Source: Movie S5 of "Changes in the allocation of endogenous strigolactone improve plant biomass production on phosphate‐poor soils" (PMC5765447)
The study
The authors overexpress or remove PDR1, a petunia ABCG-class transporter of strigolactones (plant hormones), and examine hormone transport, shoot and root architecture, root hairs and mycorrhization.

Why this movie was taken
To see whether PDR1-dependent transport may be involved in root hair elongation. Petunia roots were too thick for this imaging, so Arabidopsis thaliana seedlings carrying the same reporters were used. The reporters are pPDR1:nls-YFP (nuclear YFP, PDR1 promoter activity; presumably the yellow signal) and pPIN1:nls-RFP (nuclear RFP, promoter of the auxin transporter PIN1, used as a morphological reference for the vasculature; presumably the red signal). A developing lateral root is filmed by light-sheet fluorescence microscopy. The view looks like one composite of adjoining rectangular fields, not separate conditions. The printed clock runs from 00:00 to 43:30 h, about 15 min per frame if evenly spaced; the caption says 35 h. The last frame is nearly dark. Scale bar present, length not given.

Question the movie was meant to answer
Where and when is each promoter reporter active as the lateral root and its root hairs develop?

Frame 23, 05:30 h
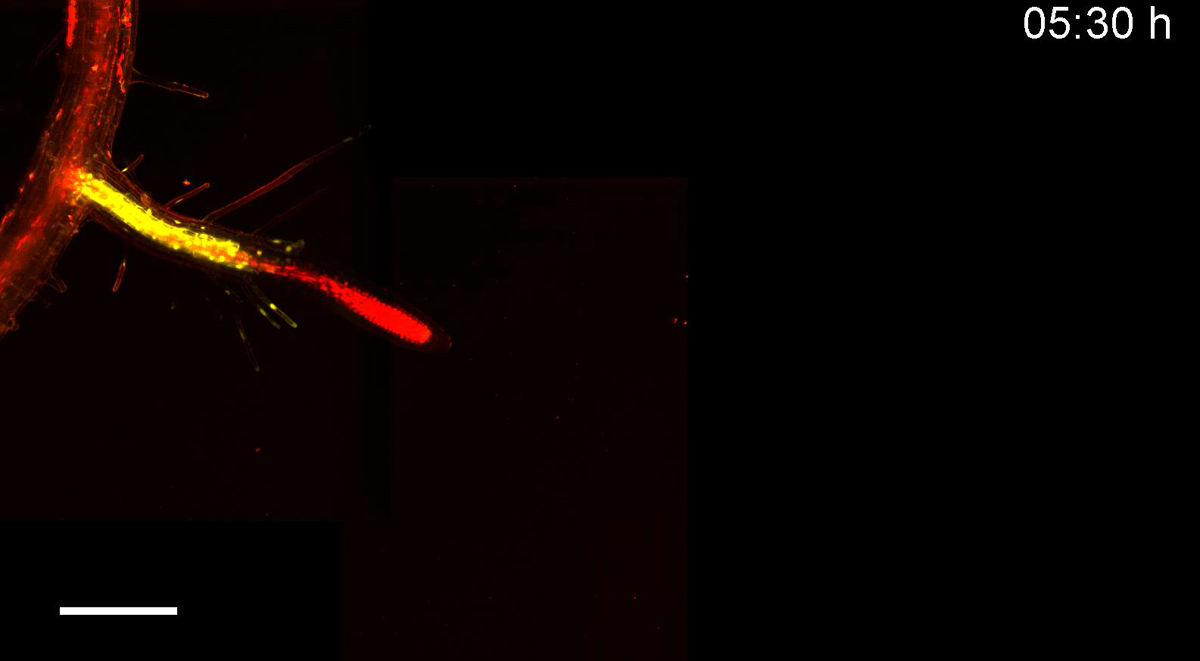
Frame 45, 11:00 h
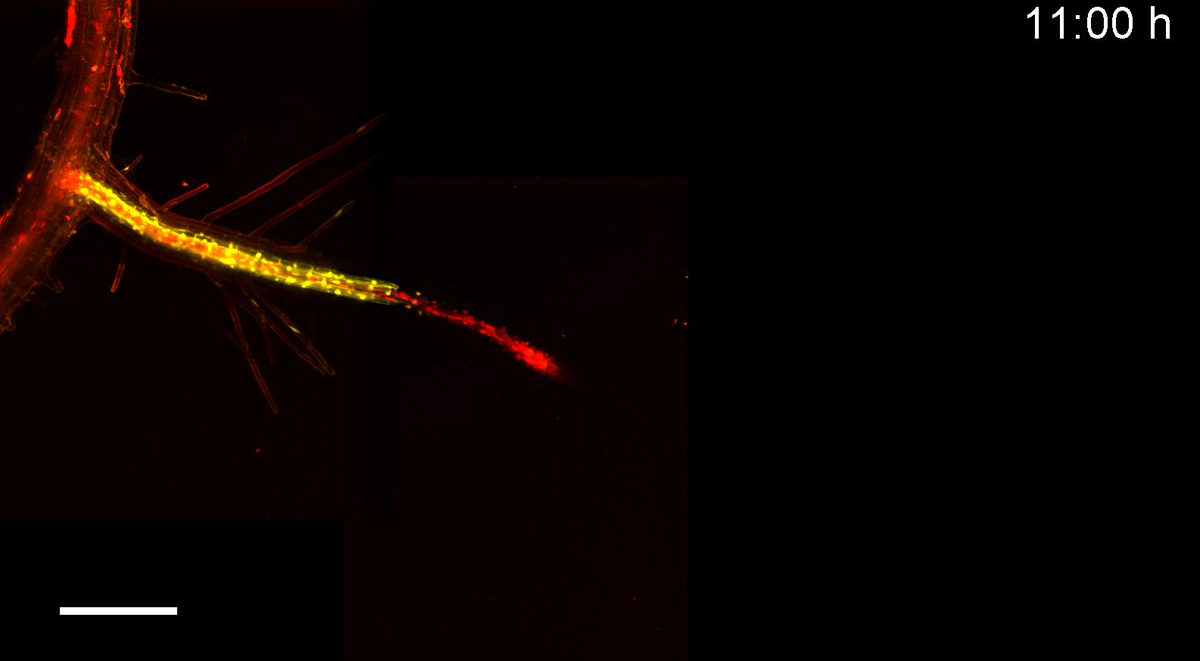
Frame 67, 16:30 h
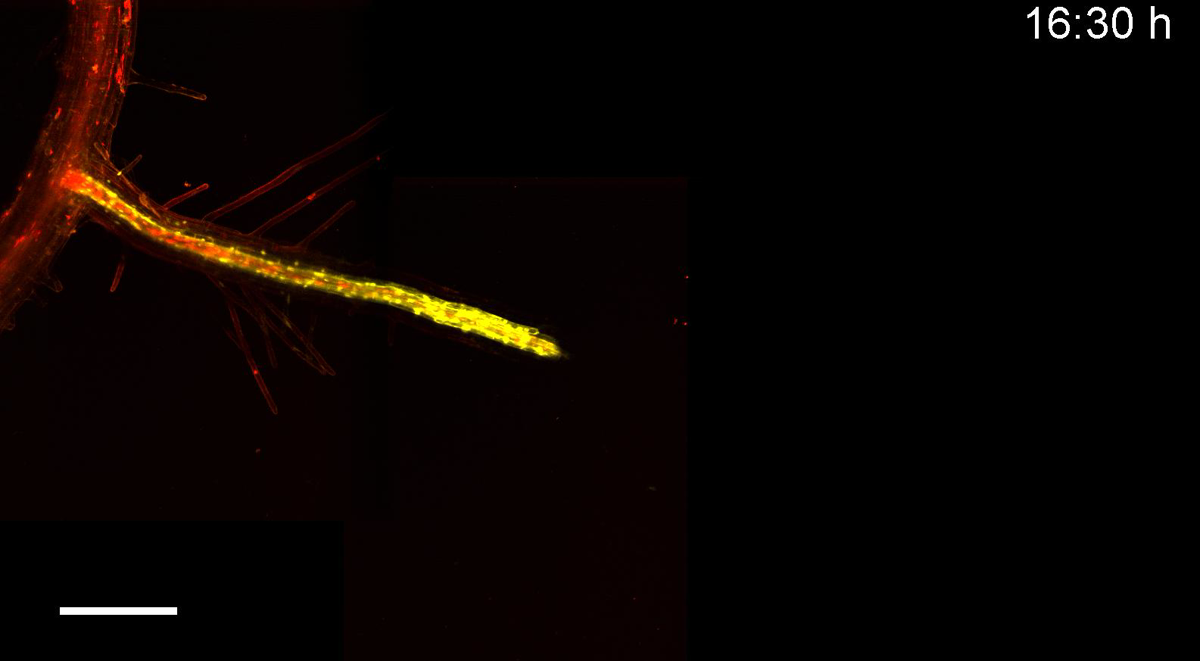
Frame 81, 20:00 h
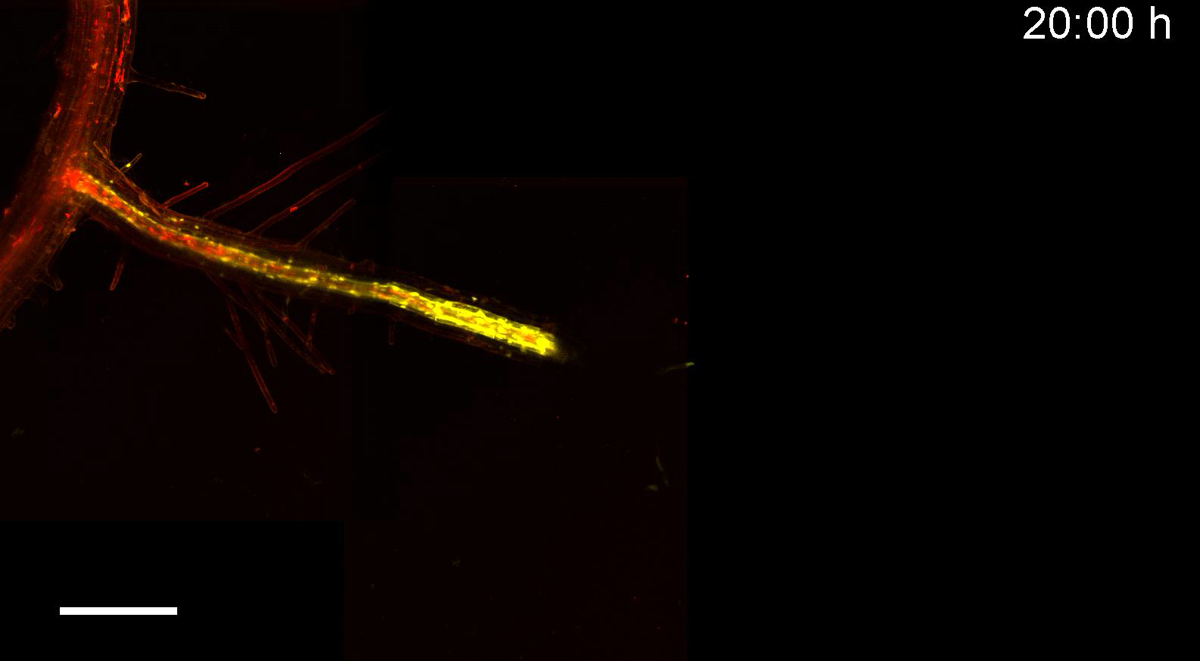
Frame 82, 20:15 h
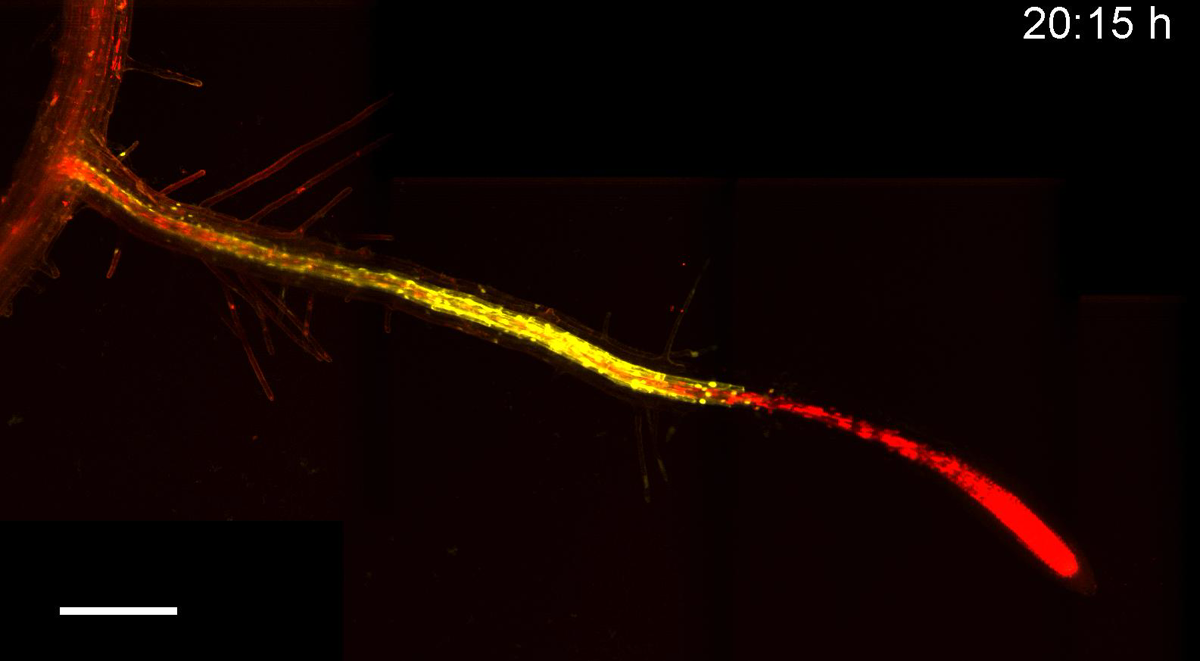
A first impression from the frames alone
Prompt outer-tissue pPDR1 activation accompanies hairs, whereas delayed activation marks the hairless stretch. Where hairs grow (about 03:45-08:15 and 20:15-27:30), pPDR1-positive outer spots and hairs appear close to the central front. In the middle stretch the front passes by 16:30, but scattered outer spots become clear only from about 18:30, and almost no hair follows even by 35 h. Inference: there may be two separable programmes, one around the core and one in outer tissue, with the timing of the outer one related to whether hairs grow. The outer spots could instead be hair cells arrested before outgrowth. This is the observation that bears most directly on the hair question.

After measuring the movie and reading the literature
Hair-poor root stretch shows late reporter spots
In one Arabidopsis side root, the one hair-poor stretch lacks early outer-cell reporter signal for a hormone transporter and gains a late one, but late spots also appear beside older hairs, and the imaged volume was cutting off the root tip at the critical time.

What could not be tested comes first: there is one root, one hair-poor stretch, no cell-type marker and no z-stack, and no other movie carries these reporters.

A lateral root grows while a sleeve of cells round its core switches on the PDR1 promoter. The first reader proposed that outer cells follow at once where hairs grow and late where they do not.

The gap is real in the visible plane: about 0.9 mm with 2 stub hairs and 2 bulges, against about 10 hairs on each side. Tracked prompt outer spots number 4 in the proximal hairy part and 0 in the gap. They also number 0 at s 530-730, a stretch that has hairs, because the nuclei seen there are mostly inside hairs. The prompt half of the pattern therefore rests on the proximal side. It is not plain that the gap differs from the distal side.

Late spots are strongest in the gap, with 12 tracks and a median of 8.4 h after the core front. Another 6 appear among normal proximal hairs at s 50-230, with a median of 13.5 h, and 3 nearer the base. So late signal does not by itself mark hairlessness. Against my own reading, there are none at this threshold at s 530-730, and the lags differ, so a uniform age-dependent wave does not fit either.

Imaging adds to the delay. From frame 43 to 81 the tip lay outside the imaged volume, and the view was reset at frame 82. Of the 12 gap tracks, 4 start at frames 82-84; one spot went from 11 to 75 in a single frame. But 2 of 12 start earlier, late spots are visible by frames 70-78, and prompt spots were already missing at frames 36-42 with the whole tip in view.

The likeliest account, at about even odds, is that prompt spots are hair-cell nuclei, so few hairs means few of them, while a patchy later signal arises in other outer cells and is partly mistimed by the view change. Stalled hair cells lighting up late is a fair rival, given the bulges and nearby nuclei. Control of hair growth by this timing is untested.

The source paper states and plots prompt signal in elongating hairs; its Fig. S7l shows the gap without comment in the passages read. The nearest other paper opened, PMC4875938, shows the reporter in Arabidopsis cortex and describes patchy outer cells in petunia. What is left as new is the late signal outside hairs, stronger in one hair-poor stretch. Imaging the full depth with a hair-cell marker would decide it.

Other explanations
R1: Hair cells stalled and switched pPDR1 on late (the first reader's alternative). For: 2 stubs and 2 bulges in the gap, late nuclei beside the s 450 bulge and the s 505 short hair, 12 late tracks in the gap against 0 at s 530-730. Against: most late nuclei are not at a bulge; 6 late tracks lie among normal hairs at s 50-230; no marker. About 25%.
R2: Incomplete imaging makes the delay and the missing hairs. For: tip out of view at frames 43-81, 4 of 12 gap tracks starting at frames 82-84, one spot appearing abruptly, detached hair pieces in frames 74-81. Against: 2 of 12 start earlier at unchanged settings; prompt spots are already missing at frames 36-42 with the whole tip in view (a dark tile seam covers s about 240-300); hairs remain missing after the reset. Alone 20%; as a contributor about 80%.
R3: Two programmes, the timing of the outer one controlling whether hairs grow (original inference). For: association in one gap. Against: late spots among proximal hairs; few prompt outer spots distally despite about 10 hairs; direction of cause untested. About 5%.

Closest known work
Nearest: PMC4875938 (opened, passages): same two reporters in Arabidopsis, pPDR1 in cortex around the PIN1 domain and outside the stele; in petunia, pPDR1 in scattered hypodermal passage cells. Same: core sleeve, patchy outer cells. Differs: static, no timing, no hair gap; it also reports pPDR1::GUS absent from root-tip epidermis (petunia). PMC5765447 (source, passages opened): same movie; prompt YFP in elongating hairs is its claim. Left as new: late outer spots not in hairs, and their abundance in the one gap. PMC7019051 (opened, passages): Medicago ABCG59 promoter in root tip and cortex, no hair timing. PMC3794009 (opened, passages): hair density depends on epidermal cell length under low phosphate, no PDR1. Six of ten searches used; Sasse 2015 and other non-open papers not read.

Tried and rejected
A first low-threshold track list mixed nuclei with cell walls beyond s 540 (contrast 11-17); replaced by a roundness-filtered count, which removed the distal late tracks at contrast >20. My first reading, that the late signal is a uniform age-dependent wave, is withdrawn: lags and densities differ between stretches. Backward traces of single late nuclei slid into the saturated core in four of five cases; only s 445 is used. Automatic tip finding was fooled by a fixed speck at x 675; those values were discarded. Faster growth giving longer cells and sparser hairs was considered: the front about doubles in speed in the gap, but the distal stretch also grew fast and has hairs; not excluded. Core green is saturated and was not compared.

